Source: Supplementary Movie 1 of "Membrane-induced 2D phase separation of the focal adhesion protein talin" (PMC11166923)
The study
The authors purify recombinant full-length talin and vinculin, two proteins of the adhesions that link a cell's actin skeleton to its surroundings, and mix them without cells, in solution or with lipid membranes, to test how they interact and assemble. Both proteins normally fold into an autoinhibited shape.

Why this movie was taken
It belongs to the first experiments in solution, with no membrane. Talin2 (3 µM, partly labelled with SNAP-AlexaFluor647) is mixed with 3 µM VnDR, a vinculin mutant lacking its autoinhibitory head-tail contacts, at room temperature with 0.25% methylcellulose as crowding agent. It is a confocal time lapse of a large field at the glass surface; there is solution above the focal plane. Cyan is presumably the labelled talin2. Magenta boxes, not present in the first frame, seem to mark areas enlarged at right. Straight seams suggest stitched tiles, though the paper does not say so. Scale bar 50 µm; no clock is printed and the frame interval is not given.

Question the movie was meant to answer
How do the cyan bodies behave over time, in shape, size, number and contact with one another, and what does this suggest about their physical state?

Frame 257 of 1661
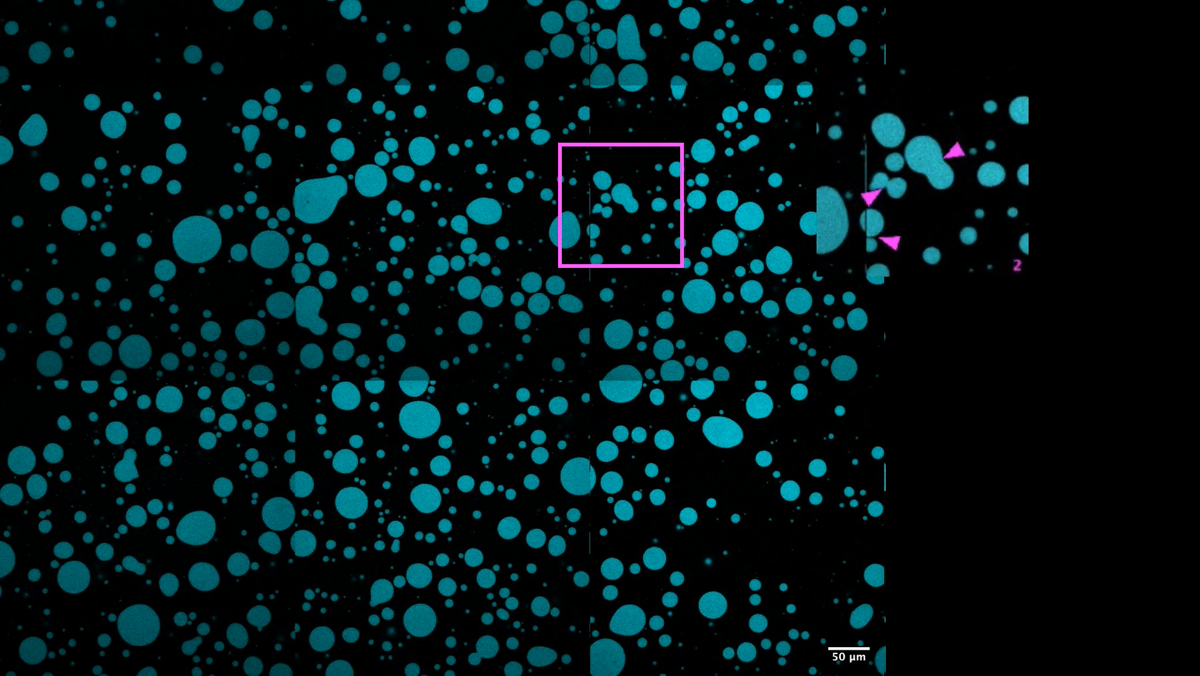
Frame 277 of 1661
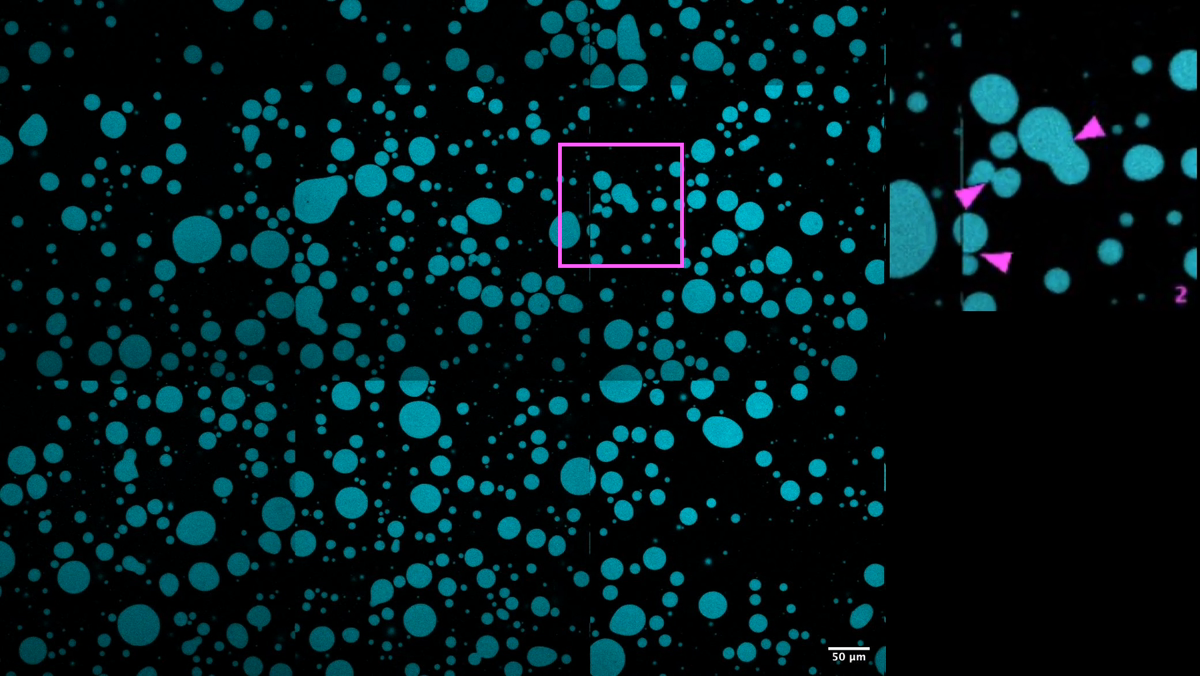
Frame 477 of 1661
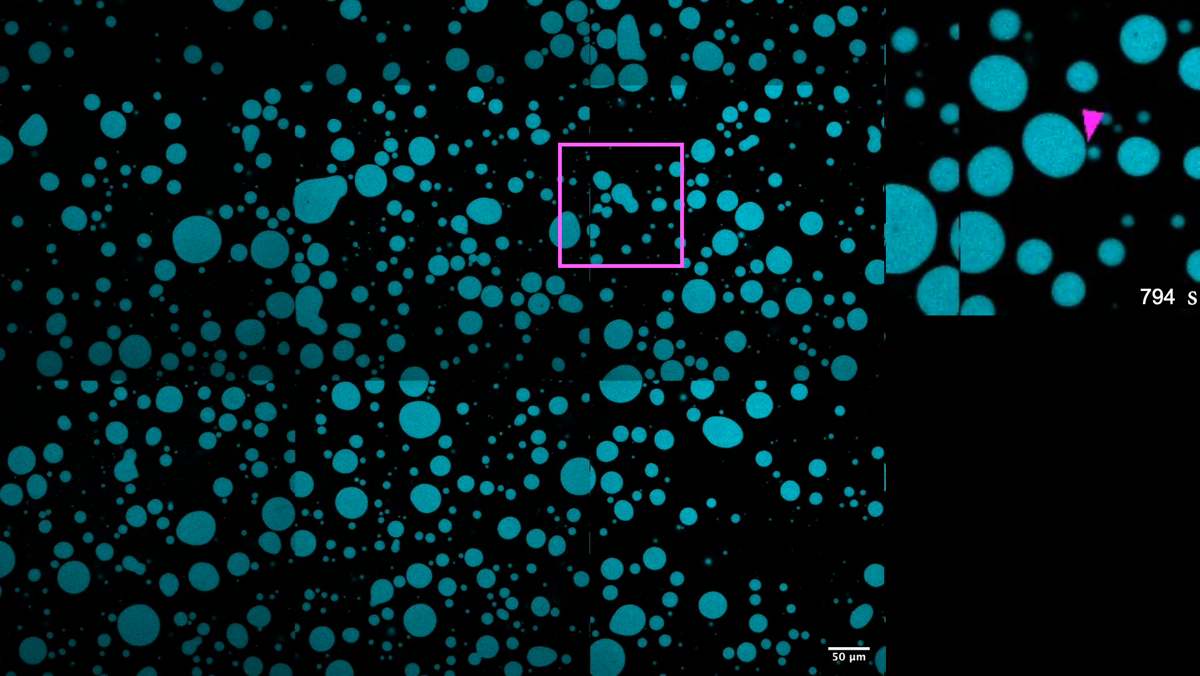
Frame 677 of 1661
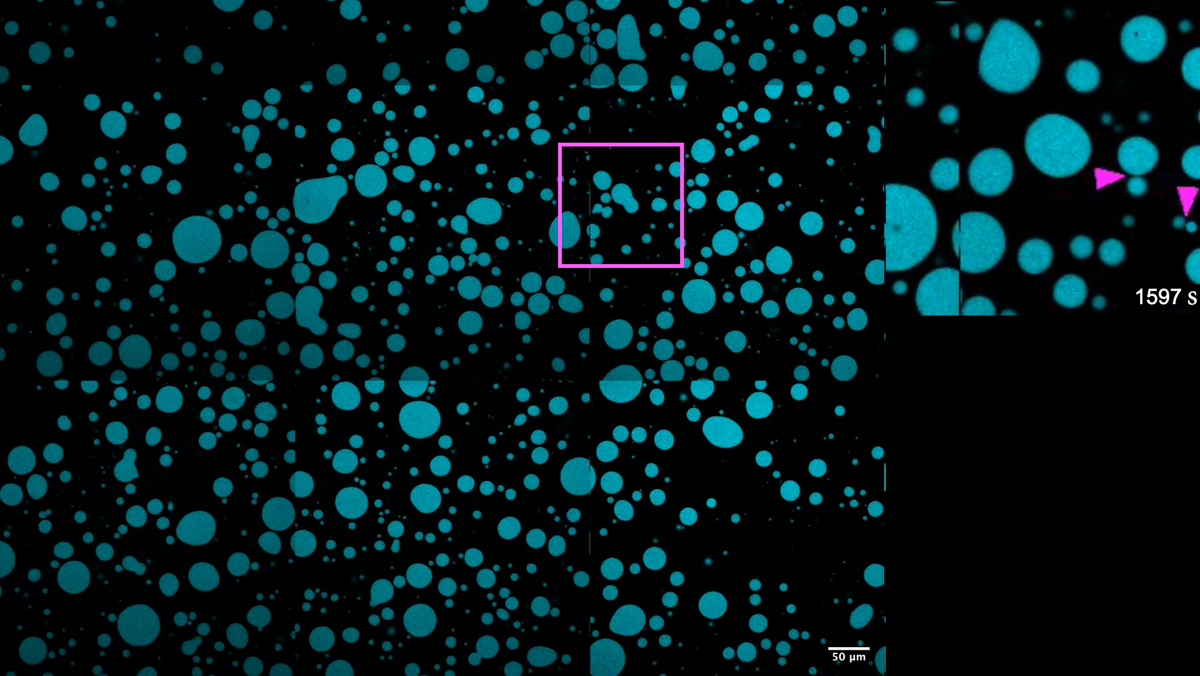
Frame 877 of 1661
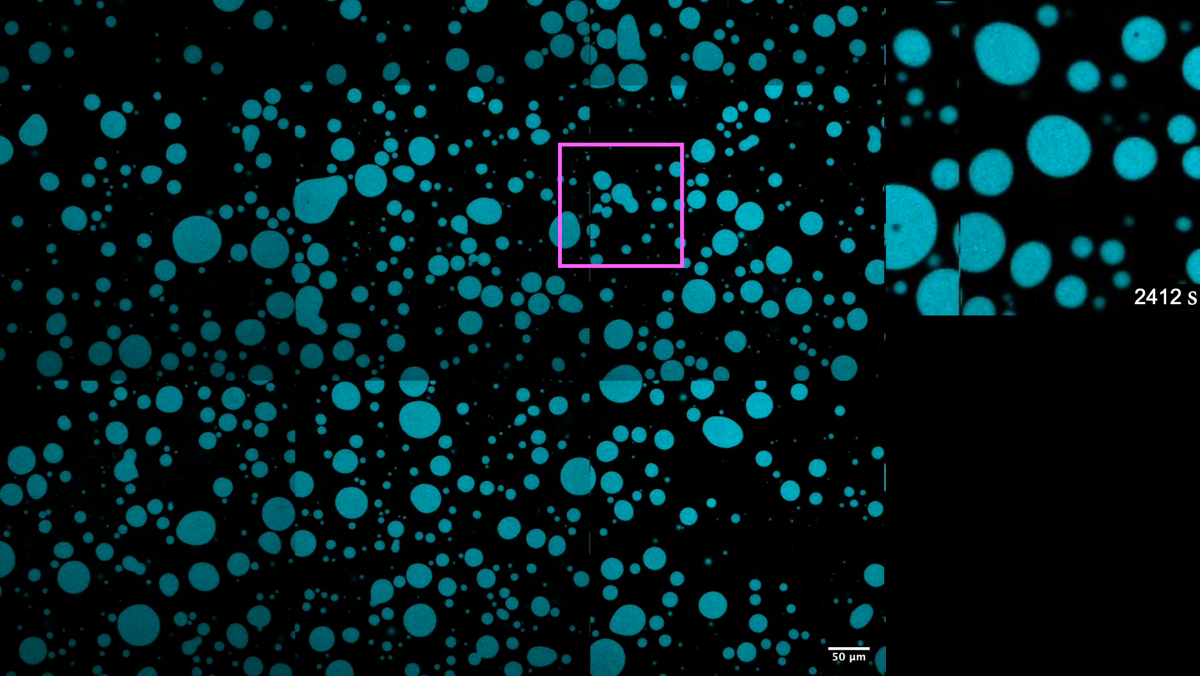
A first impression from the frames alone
A small talin-poor spot persists and darkens inside large droplets. The droplet looks nearly even at 152 s. A small dark spot is easy to see by about 1450 s and is sharper and darker by 2412 s, when the notes put its signal at about half that of the surroundings. One spotted droplet showed no visible fusion after about 600 s. A pocket trapped during fusion should not normally keep deepening. The spot could be a talin-poor phase or vacuole nucleating inside the condensate, a growing pocket of solution between droplet and glass, or a particle sinking into the focal plane. The focal plane is at the glass, so a contact defect under the droplet is a serious rival. A real internal vacuole would mean the composition is still changing after the outer shape has settled.

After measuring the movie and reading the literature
Dark pockets inside large talin droplets
A few talin-vinculin droplets, mostly larger ones, contain small dark pockets with little labelled talin; some look darker over 40 minutes, but the three measured closely did not widen, so growth of a cavity is not shown.

No z-stack, second label or glass-contact image exists for this movie, so what the dark spots are and why they darken is inferred, not tested.

Talin2 and deregulated vinculin form viscous droplets that settle on glass and fuse. The first reader noticed a small dark spot that grew darker inside a large droplet and suggested a talin-poor compartment forming there.

The spot is real. Its signal relative to its surroundings falls from about 0.90 to 0.48 while undisturbed control positions stay near 1. It was not absent at the start: it is faint but visible by 152 s. On the last image 12 of 330 measured droplets carry a spot, 8 of them among the 31 largest, at different camera positions; a moment earlier, before the held image, the count is 7 of 330. Small droplets offer little interior to score, so the size trend is partly bias. The large whole droplets in the second inset show none.

Darkening is not general. Of 13 tracks, only 2 deepen strongly after the brightness step, and 12 of the 13 were chosen because they were dark at the end. The two spots chosen because they were dark at the start, one here and one in Movie 2, both end lighter.

Nor is growth shown. Part of the darkening is a step near 820 s that coincides with brightening in all seven areas measured and slight shrinkage of small droplets, which looks like refocusing. Later deepening continues with a steady rim, which speaks against simple defocus. But in 3 of 3 fitted spots depth rises without widening. In a simple simulation a growing sphere widens by about a quarter, whereas a fixed sphere approaching focus hardly changes width. I favour pre-existing inclusions whose height relative to the focal plane changes. A pocket at the glass, a particle, or growth along the optical axis remains possible.

The parts of the paper I read do not discuss these structures, yet its figures show them: S5 has sharp round holes in droplets of the same proteins in two other conditions, though not clearly in this movie's condition, and S4 shows a rim spot. S1, S3, S6 and S7 were not viewed as images. The nearest opened paper, PMC9908939, shows dilute pockets nucleating in large RNA condensates on cooling.

So the observation stands, an internal pocket is likely, and continuing growth is not supported. What is left as new is a time course and a count in a talin-vinculin system: a modest new case of a known kind.

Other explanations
1. Vacuole nucleating and growing in an ageing condensate (20%). For: 8 of the 12 spotted droplets are among the 31 largest; slow recovery in FRAP (Fig. S4); darkening continues after the brightness step with steady rim. Against: 0 of 3 fitted spots widened; the named spot is already faintly present by 152 s. Growth mainly along the optical axis is not excluded.
2. Solution pocket between droplet and glass, thickening at fixed footprint (15%). For: focal plane near glass, constant width, nearly fixed positions; the left spot of the biggest droplet stays within about 1 px while the droplet relaxes. Against: S5 holes look internal; the Movie 2 spot moves outward with the rim, 78 to 86 px. Not excluded.
3. Unlabelled particle or aggregate inside the droplet (10%). For: constant width, sharpening. Against: graded round holes in S5. One channel cannot separate it from a vacuole.
4. Pocket trapped at fusion: a possible origin, not tested as a rate. One case seen: near (156,656) a spot appears soon after fusion and then goes only from 0.95 to 0.85.
5. Fixed camera pattern, saturation or plain bleaching: rejected as sole cause. Compression may exaggerate the last drop on the held image.

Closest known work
Nearest opened: PMC9908939 (passages). Poly-rA/PEG condensates nucleate biopolymer-poor droplets when composition changes faster than diffusion, more in larger condensates. Same: dilute-looking pockets mainly in larger condensates. Differs: cooling-driven, different molecules, dilute content tested there; here neither content nor nucleation is tested.
PMC13159163 (opened, passages): void nucleation in poly-rA condensates on cooling, linked to slow diffusion; different molecules and trigger.
PMC10275875 (not opened, abstract): vacuoles in DNA droplets whose radius grows linearly; no widening seen here in 3 of 3.
PMC8791637 (opened, word search): Cas/FAK adhesion condensates; no vacuole passage found.
PMC11166923 (source): S5 already images holes in the same proteins.
Left as new: only the time course and the incidence of such pockets in a talin-vinculin system.

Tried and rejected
Camera-fixed spot: tile coordinates of the 12 spotted droplets all differ. Display scaling as sole cause: undisturbed in-droplet controls flat. Focus from rim width in the full field: 1.2-1.4 px throughout, too coarse to decide. Inset rim values before frame 571 were corrupted by a neighbouring droplet and not used. Second inset: no clear spot by eye inside the large whole droplets, a negative for generality. Early values for one track (156,656) are invalid because the droplet was not there yet. Glucose-oxidase acidification as trigger: one search found no direct precedent with vacuoles in protein condensates; speculation. Not run: unbiased tracking of spots chosen at the start beyond the two available; timing of spots against fusion; z-resolved test (no data).

